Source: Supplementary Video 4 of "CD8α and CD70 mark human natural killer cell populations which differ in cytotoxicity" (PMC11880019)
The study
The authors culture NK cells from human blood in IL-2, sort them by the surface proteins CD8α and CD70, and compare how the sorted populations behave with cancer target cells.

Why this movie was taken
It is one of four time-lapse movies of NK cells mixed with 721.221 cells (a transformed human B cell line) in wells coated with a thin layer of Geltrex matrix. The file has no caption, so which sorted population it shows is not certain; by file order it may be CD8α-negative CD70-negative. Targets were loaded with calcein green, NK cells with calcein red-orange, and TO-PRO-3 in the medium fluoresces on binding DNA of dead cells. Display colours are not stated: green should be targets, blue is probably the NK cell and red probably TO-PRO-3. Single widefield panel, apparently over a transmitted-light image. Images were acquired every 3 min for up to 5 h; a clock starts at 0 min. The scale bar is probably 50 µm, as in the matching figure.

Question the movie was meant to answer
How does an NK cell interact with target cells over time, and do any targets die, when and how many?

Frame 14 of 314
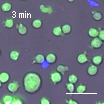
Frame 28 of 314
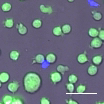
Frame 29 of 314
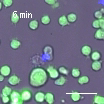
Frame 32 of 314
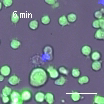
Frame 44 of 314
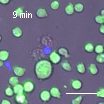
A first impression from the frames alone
Four probable kills in about 15 min without the NK cell leaving its earlier victims. Seen: the NK cell lies between two intact targets at 3 min. Targets next to it have lost calcein or are leaking by 6, 6-9, 12 and 15 min, and it stays among them. Established: serial killing is usually described as detaching from one target before attacking the next, and the rate here is high compared with the study cited in the summary. Inference: the cell may hold several contacts at once and divide its granules among them, or start new synapses before ending old ones. Granules and synapses are not visible, and this is one cell.

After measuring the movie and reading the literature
One killer cell strikes four targets in minutes
A single human natural killer cell makes four touching tumour cells lose their dye within about 12 minutes and keeps touching three of the four; the paper's own figure numbers these four kills, and the same laboratory had already described killing without detaching.

What would settle the mechanism cannot be run here: there is no granule label, no degranulation signal, no perforin block, and images are 3 min apart. The cause of each loss and any splitting of granules are therefore untested.

What is seen is real. One NK cell touches two calcein-positive targets at 3 min. By 6 min one has lost its calcein (59 to 1) and the other three quarters of it (78 to 20). A third falls from 103 to 18 between 9 and 12 min and a fourth from 46 to -9 between 12 and 15 min, while untouched targets fade only from 70 to 59. So 4 of 4 contacted targets were lost in about 12 min; 3 of 4 later turn red, and the third does not by 33 min.

The claim that it never leaves its victims is too wide. Three stay beside it, with one point corrected after the fact. The fourth corpse separates by 12-15 min and lies 37 µm away at 24 min. A second NK cell enters the cluster at about 27-30 min and leaves at 33 min, so a fifth death is ambiguous.

Elsewhere, with an earlier victim still near the NK cell, later kills occurred in 2 of 2 cases in Video 1 and 1 of 2 in Video 3; before the other, that cell had moved away. Video 2 was too crowded to score. No pair of losses in one interval appeared among 6 kills measured in Videos 1 and 3. An automatic contact control went partly against the reading: it missed visible kills, and found as many far losses as near ones in Video 2 (5 and 5).

The source paper already shows the event. Fig. 5B, bottom row, is this movie with its clock shifted by 3 min, numbering the same four targets, with 1 and 2 dead in one panel, labelled CD8α+CD70+. Contact times near 50 min against kill times near 10 min make retention ordinary. The supplements add nothing on this.

Nor is it new. The same laboratory reported in 2021 killing of neighbours 'without prior detachment', and several in a short span, on antibody-coated 721.221 cells. Bhat and Watzl in 2007 saw overlapping contacts and attachment after lysis, but never simultaneous killing. What remains open is whether the first pair was hit at once: one pair, one cell, and sampling too slow to tell.

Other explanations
1) Granules divided among several synapses at once. For: T1 and T2 both touch at 3 min and leak by 6. Against: T3 and T4 fall in separate later intervals; T1 and T2 are unequal at 6 min; no such pair among 6 kills measured in Videos 1 and 3. Untested; about 10% for the T1/T2 pair.
2) Unlabelled or stacked NK cells make some kills. Against: blue area is 52-72 px from 3 to 27 min and rises only when a second cell visibly joins. Unlabelled cells cannot be excluded. About 5% for kills 1-4; a real concern for the fifth death.
3) Spontaneous or pre-existing leakage. For: T1 and T4 were dim before loss (59 and 46, untouched median about 60), and 1 of 109 far target-intervals here and 5 of 68 in Video 2 were flagged as losses. Against: four clustered round one NK cell, all calcein-positive before. About 5%.
4) Calcein loss without death, focus or display artefact. For: T3 shows no red by 33 min. Against: neighbours stay bright in the same frames, ghost shapes, red in 3 of 4. Below 5% for the set.
5) Corpses stick passively rather than being held by live synapses. Equally compatible with the pixels; it changes the meaning of 'stays', not the fact.

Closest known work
Nearest: PMC8008054 (Karampatzakis 2021, same laboratory; opened). NK cells and 721.221 targets in Matrigel, every 3 min: 'NK cells killed multiple available neighboring targets without prior detachment (Supplementary Videos 7, 8)'; 'Occasionally, NK cells could kill multiple targets within a particularly short time span (Supplementary Video 9)'. Same: both features. Differs: antibody-coated targets there, none here. Left as new: little beyond the absence of antibody, which the source figure already shows.
PMC1828617 (Bhat and Watzl 2007; opened): IL-2 expanded NK cells on 221 targets; one cell touches two or more targets, some stay attached after lysis, about four kills per cell, but 'we never observed any simultaneous killing'. Same: overlapping contacts and retention without antibody. Differs: two losses in one 3-min step here, which does not contradict it at this sampling.
PMC4820656 (opened): resting NK cells on K562, up to eight kills in 12 h.
PMC3832890 (review; opened): CTLs attack several targets at once, NK cells detach and re-engage.
PMC1544161 (Wiedemann 2006): not readable; title only.

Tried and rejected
Hidden labelled NK cell for kills 1-4: not supported, but one passes through at about 27-33 min. Automatic loss detector: missed visible kills, flagged far losses in three of four movies, not used as proof. T3 at 18 min: first placement 18.4 µm, re-placed to 9.4-10.2 µm. My earlier statement that Video 3 shows killing from inside the cluster throughout: narrowed, since 1 of 2 measured later kills did not. Wiedemann 2006 unavailable; burst search found nothing closer.

